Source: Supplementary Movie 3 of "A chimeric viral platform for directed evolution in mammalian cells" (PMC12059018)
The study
The authors build a virus-like-vesicle system that mutates and selects proteins inside mammalian cells. One target is Nb139, a nanobody that binds p53, which they test as a fluorescent biosensor inside living cells.

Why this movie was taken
It shows cultured cells treated with cisplatin, a DNA-damaging drug, and expressing Nb139 with the single substitution S26P fused to eGFP (green), without an added nuclear localization signal. Green therefore reports where the nanobody fusion is. Nuclei are labelled with mCherry; the legend calls this red, but it appears grey-white in this file. Companion movies show turboGFP alone (Movie 1) and parental Nb139-eGFP (Movie 2). Single field, live high-content imaging; the methods give frames about 11 min apart over 24 h. This file has 110 frames, with no printed clock or scale bar. The cell line is not stated for this experiment (probably BHK-21), nor is the time of the first frame relative to cisplatin addition.

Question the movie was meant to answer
Where in the cell is the nanobody signal during cisplatin treatment, and does its distribution change over time?

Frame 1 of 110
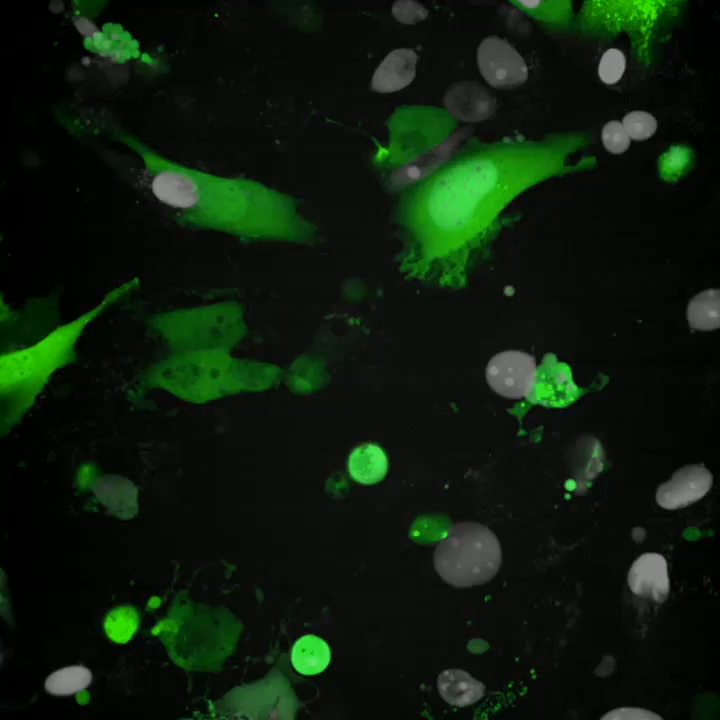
The cells make a p53-binding nanobody, Nb139-S26P, fused to eGFP. At roughly 40 kDa, with no added localization signal, the fusion should pass slowly through nuclear pores and accumulate wherever it is bound. Cisplatin crosslinks DNA. In other cells with functional p53, damage kinases then stabilize p53 and it builds up in the nucleus, where it drives arrest or apoptosis. The movie tests whether the nanobody's distribution follows such a change.

The population is already mixed. Many mCherry-labelled nuclei belong to cells with little or no nanobody, and expressing cells differ widely in level. In the large spread cell, the fusion fills the cytoplasm out to a ruffled or retracting margin and also the nucleus, sparing small spots that are probably nucleoli. Its nucleus is about 1.2 times brighter than the nearby cytoplasm, and the spindle-shaped cell shows a similar excess. The display appears to show the brighter label at each point, so overlaid mCherry does not explain this, but cell thickness could. turboGFP alone shows much the same nuclear excess in a companion movie, so this is not evidence of p53 binding. The same display rule hides nanobody dimmer than mCherry in strongly labelled nuclei. Two adjoining expressing cells show diffuse nanobody around dark, vacuole-like spaces, with no clear nuclear accumulation.

Some cells are already in trouble: several are compact and round, one has broken into a cluster of blebs as in apoptosis, and another is shrunken and vacuolated against an intact mCherry nucleus. Cisplatin may be responsible, but expression stress or vector toxicity could contribute, and rounding alone could also be mitosis or detachment.

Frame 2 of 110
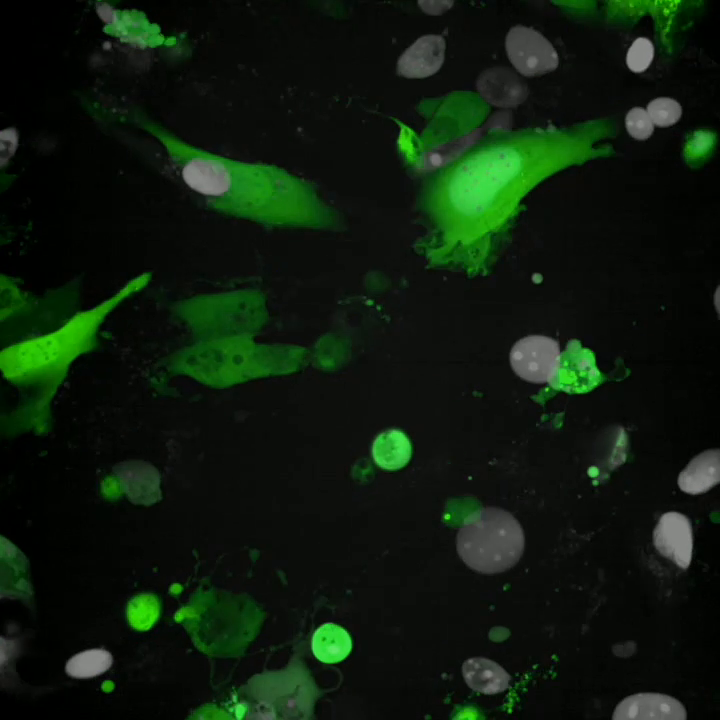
The expressing cells remodel their edges over this roughly 11-minute step, but the nanobody does not visibly redistribute. The whole field moves together, a stage shift rather than migration. In the large spread cell, Nb139-S26P still fills cytoplasm and nucleus around the same small dark spots, while its lacy margin folds into a new pattern, probably through actin-driven ruffling and retraction. A thin process beside it thickens and brightens, more likely from cytoplasm gathering there than from new synthesis in so short a time.

The small expressing cell against the large pale nucleus changes from a smooth oval to an irregular outline, and one of its two bright puncta is no longer distinct. The punctum may have dispersed or left focus. The neighbouring nucleus stays intact. The bright round cells remain round and neither divide nor fragment, so their fate is unresolved. In other cells p53 builds up over hours after cisplatin, so a stable distribution here says little about binding.

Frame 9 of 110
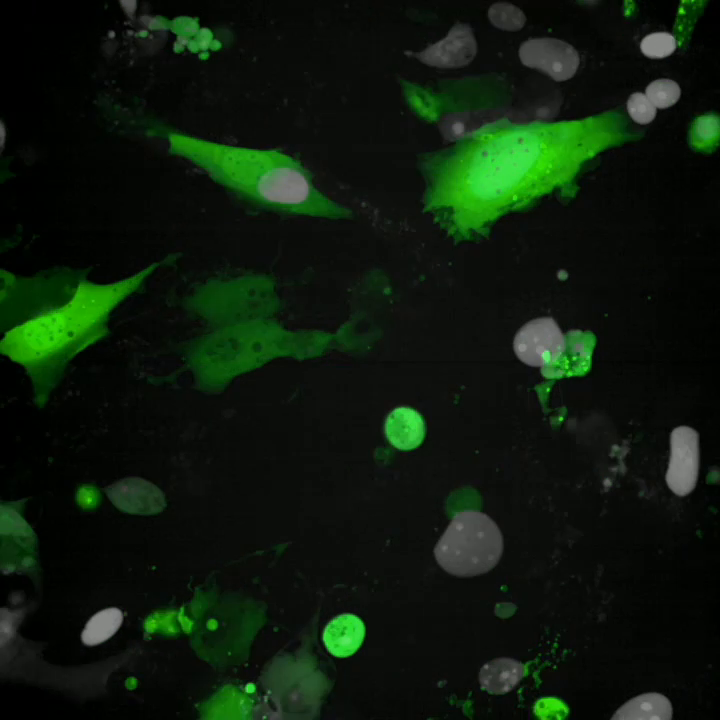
Over about 77 minutes, the cells keep moving and dying, while Nb139-S26P shows no clear shift into or out of nuclei. The large spread cell withdraws its lacy margin into short spikes, as expected if actomyosin contraction outpaces protrusion. Its nanobody still fills cytoplasm and nucleus in nearly the same proportion, but small bright puncta emerge in the cytoplasm around the nucleus, possibly aggregates or material in lysosomes.

The mCherry nucleus on the spindle-shaped cell slides along it, faster toward the end. The spindle cell has its own nucleus, visible as a slightly brighter, spotted oval of nanobody, so the travelling nucleus probably belongs to a non-expressing cell crawling over or under it. It hides the spindle cell's signal because the display shows only the brighter label there, so its grey look is not nanobody exclusion.

One bright round cell breaks into a lumpy, elongated cluster, consistent with apoptotic fragmentation, while two others stay round. The vacuolated cell loses a side process and compacts against the intact mCherry nucleus, which may be its own or a neighbour's. The adjoining pair dims, through leakage, turnover or focus drift.

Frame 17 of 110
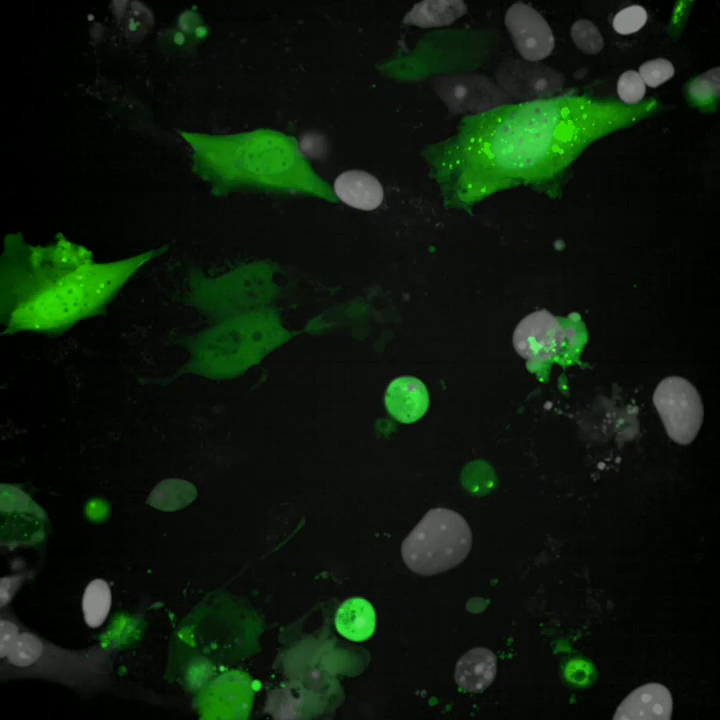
In the large spread cell, part of the Nb139-S26P pool leaves solution and gathers into cytoplasmic bodies. The few puncta seen earlier multiply over about 88 minutes, and those beside the nucleus enlarge and appear to merge into one bright mass while the diffuse signal, including over the nucleus, weakens. This resembles aggregation with transport toward the centrosome, as in aggresomes. Lysosomes are less likely, because acid dims eGFP. Most bodies lie outside the nucleus, with a few overlying it, so this is not p53-driven nuclear accumulation.

Not every cell does this: the spindle cell stays smooth. The mCherry nucleus has now moved clear of it, supporting the view that it belonged to another cell. The spindle cell's own nucleus remains about 1.2 times brighter than its cytoplasm, unchanged since the start.

Elsewhere, the bright cell at the left edge pushes a lobed, ruffled margin over its dimmer neighbour and gains cytoplasmic puncta of its own, while its nucleus stays free of bright bodies. The small cell parts from the large pale nucleus, rounded and carrying bright puncta. The lower cell of the dim pair narrows its side arm to a thread.

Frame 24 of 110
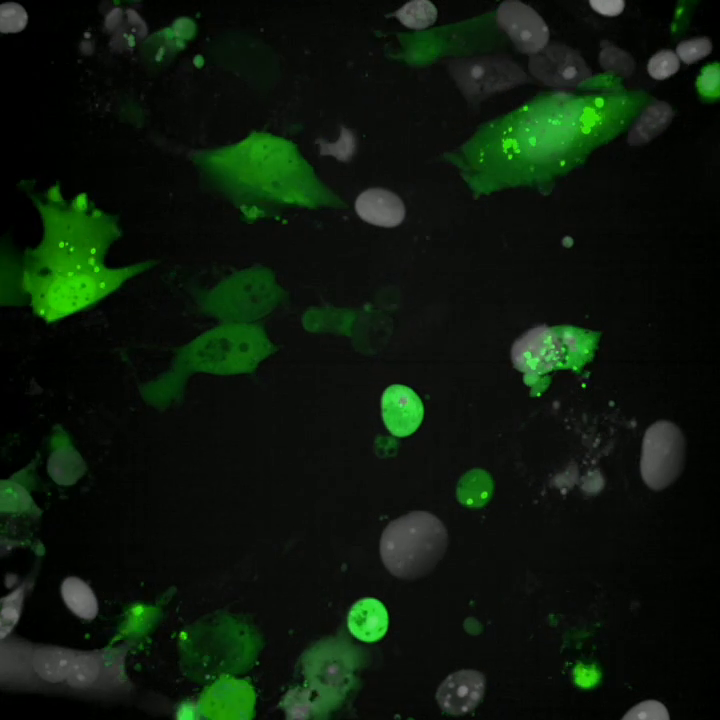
The large spread cell keeps its nanobody bodies mainly in the cytoplasm and consolidates them over about 77 minutes: scattered peripheral puncta thin out while clusters persist on both sides of the nucleus. Two collection sites fit a single aggresome less well and suggest several aggregates or compartments. Its nucleus stays diffuse, without clear new foci, so there is still no sign of p53-driven recruitment. The overall dimming comes mostly in one frame step, when several cells shift abruptly, so a focus change or recording gap may contribute.

The bright left-edge cell extends its lobed margin into a broad, knobbed arm and gains more cytoplasmic puncta. Its spotted nucleus holds more diffuse nanobody than the surrounding cytoplasm, as it did earlier, but gains no bodies.

The vacuolated cell pushes out a pointed protrusion, so it is probably alive. Beside the spindle cell, an mCherry nucleus without visible nanobody becomes a ragged crescent, probably dying or indented by a vacuole.

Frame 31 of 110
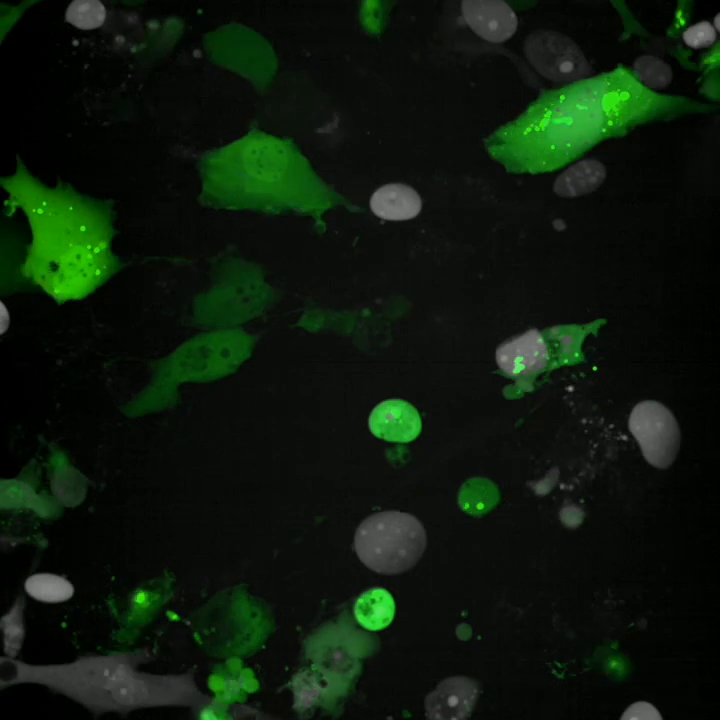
One expressing cell at the lower edge abruptly takes on an apoptotic form: its compact body breaks into rounded lobes within roughly 22 minutes, probably as actomyosin contraction drives cytoplasm into blebs. The lobes keep their nanobody, so their membranes are probably still sealed. Cisplatin is a plausible cause, but not a proven one. The ragged mCherry crescent thins to a faint wisp, favouring nuclear death or loss from focus over indentation.

A previously dark cell above the spindle cell comes up with a smooth, rising signal, so it is probably starting to make the fusion. Expression is therefore still being switched on during the recording.

The large spread cell survives and draws out a long process. Its nanobody bodies coalesce into a mass on one side of the nucleus and elongated aggregates on the other, still without clear nuclear foci. The spindle cell's nucleus stays modestly brighter than its cytoplasm, as at the start, so it has not gained nanobody.

The persistent bright ovals do not divide, making ordinary mitosis unlikely. Some are nucleus-sized with nucleolus-like gaps, and the central one holds an mCherry-rich spot where nanobody is reduced. They could be nanobody-filled nuclei, or rounded cell bodies that contain a small nucleus.

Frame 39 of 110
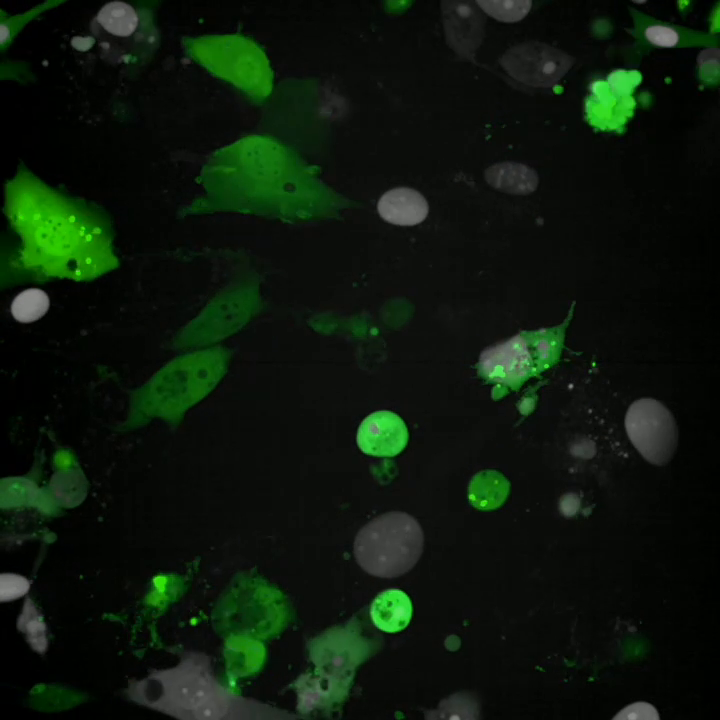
The large spread cell, which had collected the most nanobody aggregates, now dies. It first pulls its edge into ragged spikes while its body stays spread, then within about 11 minutes collapses into a cluster of bright lobes, leaving small fragments on the substrate. This fits apoptotic contraction and blebbing after loss of adhesion. The lobes hold concentrated Nb139-S26P, so most membrane is probably still sealed. No nuclear shift of the nanobody preceded the collapse. Cisplatin damage, proteotoxic stress or vector toxicity could each be responsible; aggregation came first but need not be the cause.

The compact cell above the spindle cell roughly doubles its nanobody signal, which stays smooth; its nucleus becomes visible as a slightly brighter oval as the level rises. A second dark cell beside it also begins to show faint nanobody. New synthesis is the simplest explanation for both.

The cell that blebbed earlier at the lower edge loses its separate lobes and becomes one smoother, rounded body, perhaps through swelling or fusion of blebs.

Other cells survive: the left-edge cell retracts its knobbed arm but keeps cytoplasmic puncta, and the spindle cell gains a vacuole-like gap without aggregates. The vacuolated cell and its adjoining mCherry nucleus move together within one spiky outline, so that nucleus is probably its own.

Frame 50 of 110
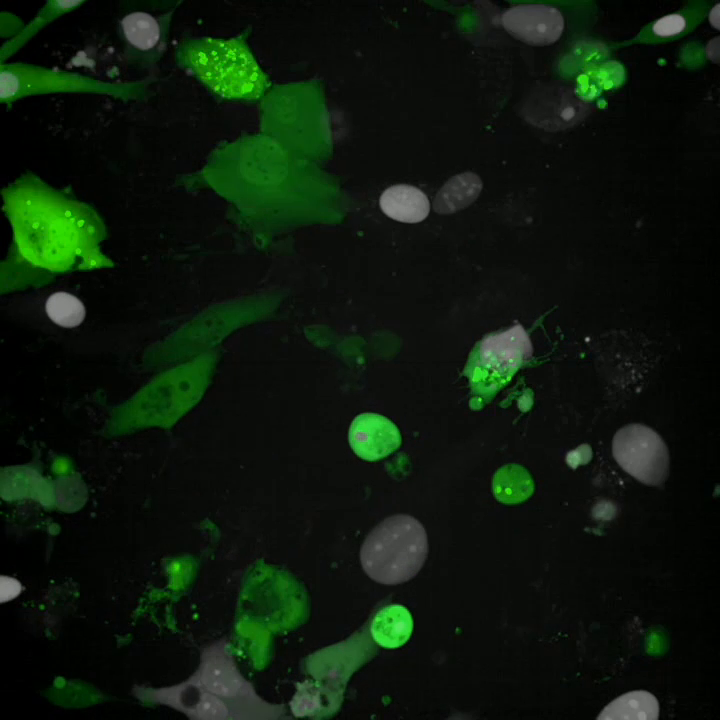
In the compact cell above the spindle cell, Nb139-S26P first rises in the nucleus relative to cytoplasm and then aggregates. As the cell brightens, its nucleus goes from about 1.15 to 1.4 times the cytoplasmic level and becomes patchy around nucleolus-like gaps; mCherry is too weak there to explain it. Over the next half hour dozens of bright puncta appear throughout the body. This is the clearest nuclear gain so far in a living cell. p53 binding could cause it, but so could nuclear condensation of an overproduced fusion. Rising expression followed by puncta fits a poorly soluble protein passing its solubility limit; high expression of other nanobody fusions is sometimes accompanied by aggregation [PMC6640688]. Puncta then obscure the nucleus, so p53-bound foci cannot be ruled out. The cell beside it brightens about threefold without puncta.

The lobes of the dead spread cell tumble in and out of focus. Bright bodies stand out as the surrounding signal looks weaker, but several lobes still hold diffuse nanobody, so leakage is uncertain.

The vacuolated cell gathers its aggregates to one side of its mCherry nucleus, which shows no nanobody brighter than the label, and its process thins to branched threads. The spindle cell loses its vacuole-like gap and stays diffuse, with a modestly brighter nucleus but no foci.

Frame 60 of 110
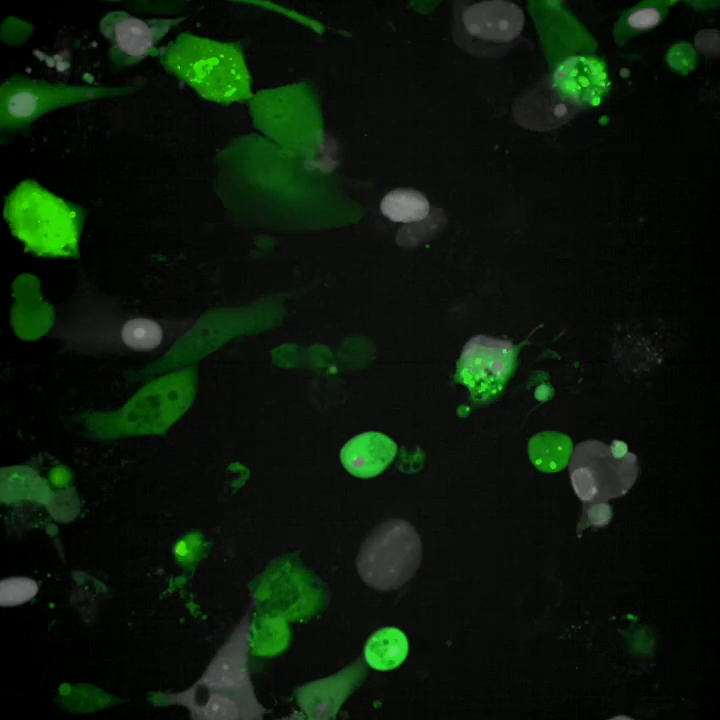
A cell without visible nanobody now dies: its large mCherry nucleus, still smooth about 55 minutes into the interval, is gone one frame later, within about 11 minutes, leaving a condensed bright body beside a faint haze that becomes lumpy. By the end, mCherry fills a rounded cell body around a ring-like remnant. The nuclear envelope has probably failed and released mCherry while chromatin condensed at the nuclear edge. Mitosis also releases nuclear proteins, but the lobed outline and off-centre remnant favour apoptosis. Death here needs no visible nanobody, so aggregation cannot be the general cause; cisplatin or vector toxicity remains possible.

In the compact punctate cell, Nb139-S26P puncta coalesce into fewer, larger bodies, with a central cluster that could overlie the nucleus. The remains of the large spread cell gather from lobes into one swollen, rounded body containing the old aggregates and diffuse nanobody, so much of the fusion is still retained.

The bright left-edge cell contracts to little more than half its earlier area while its signal intensifies, and its dim neighbour breaks into lobes, probably dying. The spindle cell has spread to form the lower half of a broad, smooth pair with the newly expressing cell. Both stay diffuse; its nuclear outline blurs in the last frame, probably through lifting or defocus.

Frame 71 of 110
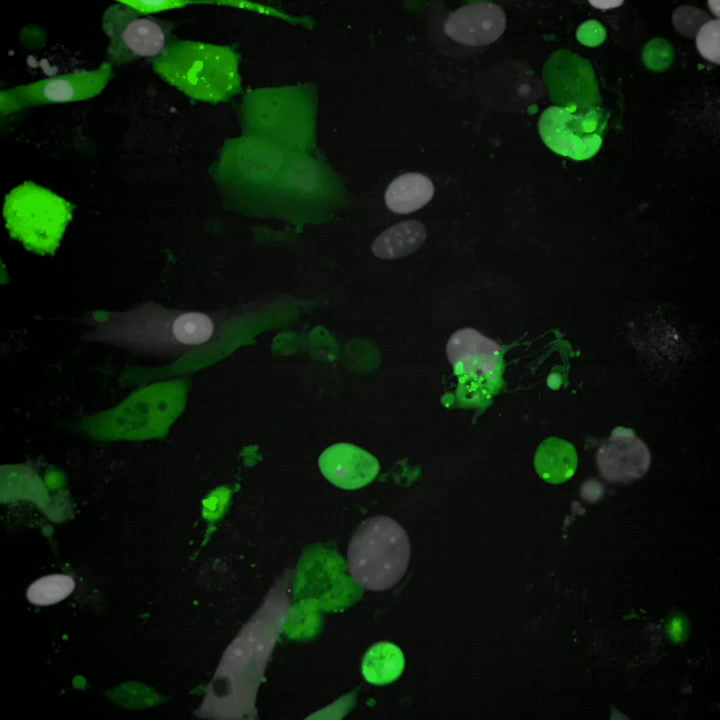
The remains of the large spread cell, dead for several hours, change form again. The aggregate-filled body first shrinks; then within about 22 minutes a uniformly bright, sharp-edged compartment comes into view beside its bodies and enlarges over the next hour. The haze around it beforehand suggests that part of this is a lobe turning into focus, and the rest probably swelling of a sealed bleb. Its tone, nanobody with some mCherry, matches the whole corpse just after collapse, so it does not mark a nucleus, and nuclear entry or p53 binding is not needed. A corpse can therefore present a smooth, nanobody-filled body resembling the persistent bright ovals.

The burst mCherry cell loses its ring-like remnant and contracts into one speckled ball, which supports death over mitosis. The two-lobed left-edge cell sheds a small fragment and slides out of the field. Its bright neighbour contracts further into a compact body whose puncta merge into the general brightness. The vacuolated cell lengthens its branched retraction threads, and its puncta stay clustered beside its nucleus. The former spindle cell, lower in the smooth pair, again shows a faint nuclear outline, as expected if focus had hidden it.

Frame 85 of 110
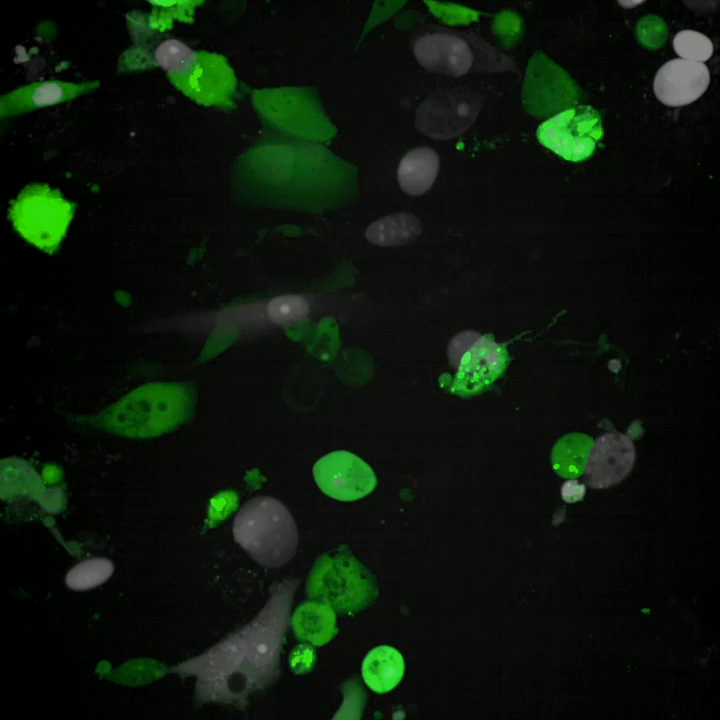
Over about 2.5 hours, death and migration continue, with no general shift of Nb139-S26P into nuclei. The bright elongated cell at the upper edge stays spread for most of the interval, then collapses into lobes within about 11 minutes. The lobes keep their nanobody, as in apoptotic blebbing with membranes still largely sealed.

The large mCherry nucleus beside the expressing cell moves around it, creasing sharply on the way and later rounding up. A living, unlabelled cell is probably pulling it through a tight space, and the nucleus springs back because its lamina and chromatin are elastic. It shows no nanobody brighter than its mCherry and no expressing cytoplasm around it, so it probably belongs to a non-expressing cell.

The small expressing cell nearby rounds up, and a punctate body appears beside it late, perhaps a fragment or drifting debris. The smooth body in the remains of the large spread cell becomes lobed, as expected of clustered blebs rather than an intact nucleus. The vacuolated cell keeps its branched threads, which merely fade in the last frame, probably through focus, and its puncta remain clustered.

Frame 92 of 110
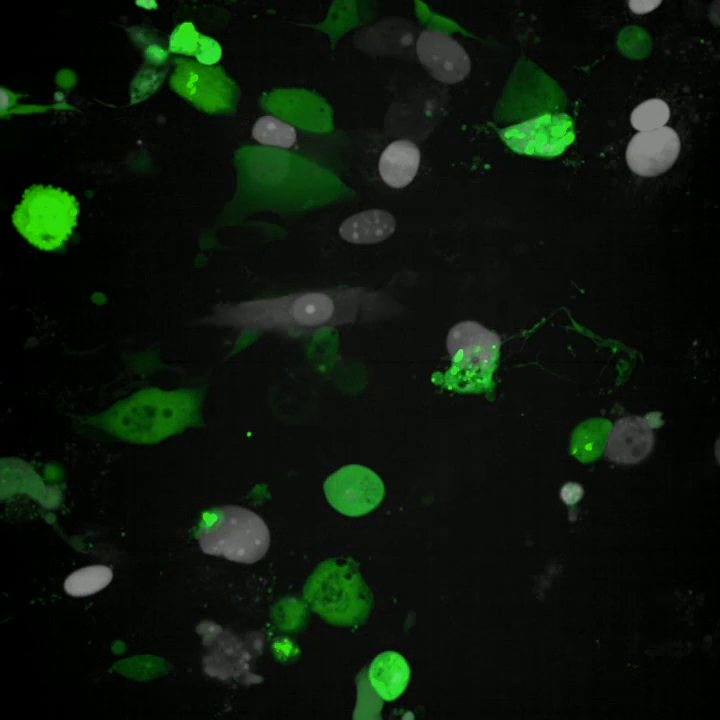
Another cell without bright nanobody dies: the large spread cell at the lower edge, already filled with mCherry, collapses within about 22 minutes into a ragged, lobed remnant. This cell had long been spread and motile with mCherry throughout its cytoplasm and two sets of nucleolar spots, so it was probably binucleate. Incomplete import, leakage or excess mCherry therefore did not kill it quickly, and its cytoplasmic label is not itself a sign of imminent death. The collapse again argues against nanobody aggregation as the general cause of death.

In the dead upper-edge cell, the cluster of lobes becomes two smooth, bright balls over roughly half an hour, probably as blebs swell or fuse with much of their membrane still sealed. A nucleus from what is probably an unlabelled migrating cell crosses the compact aggregate-bearing cell and wedges between the smooth pair. Where it crosses, the aggregates show through it, by overlap rather than uptake.

The vacuolated cell's branched threads remain stretched, and its puncta stay massed beside its mCherry nucleus. The former spindle cell, lower in the pair, keeps diffuse nanobody, with no general nuclear shift.

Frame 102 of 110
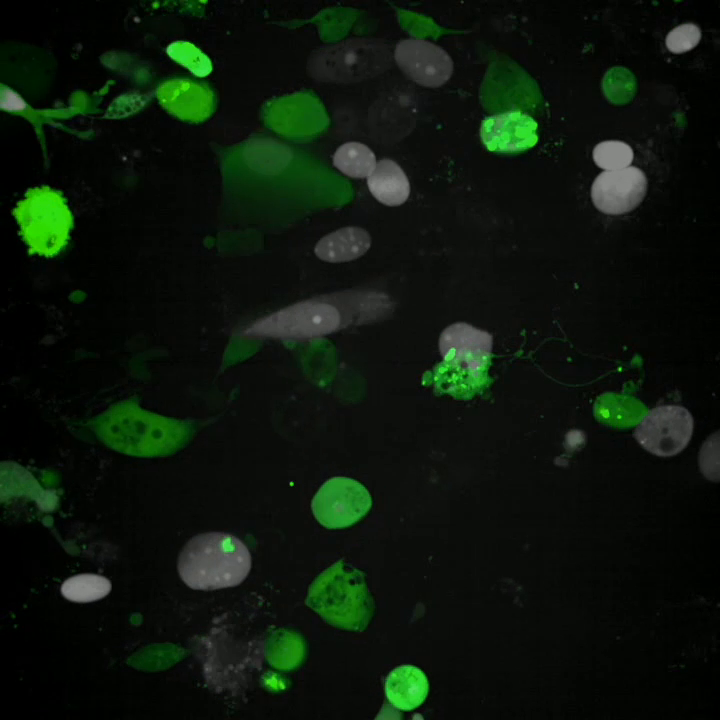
Cell death moves into a later stage over about 110 minutes, and Nb139-S26P still shows no general shift into nuclei. The dead upper-edge cell's two balls become one smooth, bright oval during the last half hour or so, probably by fusing or by one eclipsing the other. A dead cell body can therefore look like the persistent bright ovals, so those need not be nanobody-filled nuclei. The collapsed lower-edge cell crumbles into faint granules as its mCherry disperses, consistent with secondary necrosis.

The elongated cell carrying mCherry outside its nucleus draws in its tail while its cytoplasm brightens. Contraction would concentrate the label, but further nuclear leakage is possible; it resembles the lower-edge cell before collapse.

The bright aggregate at the edge of the large pale nucleus comes to lie within its outline, probably as the nucleus slides across it. The dimmer cell body around the aggregate disappears there because mCherry outshines it, so this is overlap, not nuclear recruitment. The vacuolated cell's thick process breaks into thin, beaded threads, while its aggregates stay beside the mCherry nucleus.

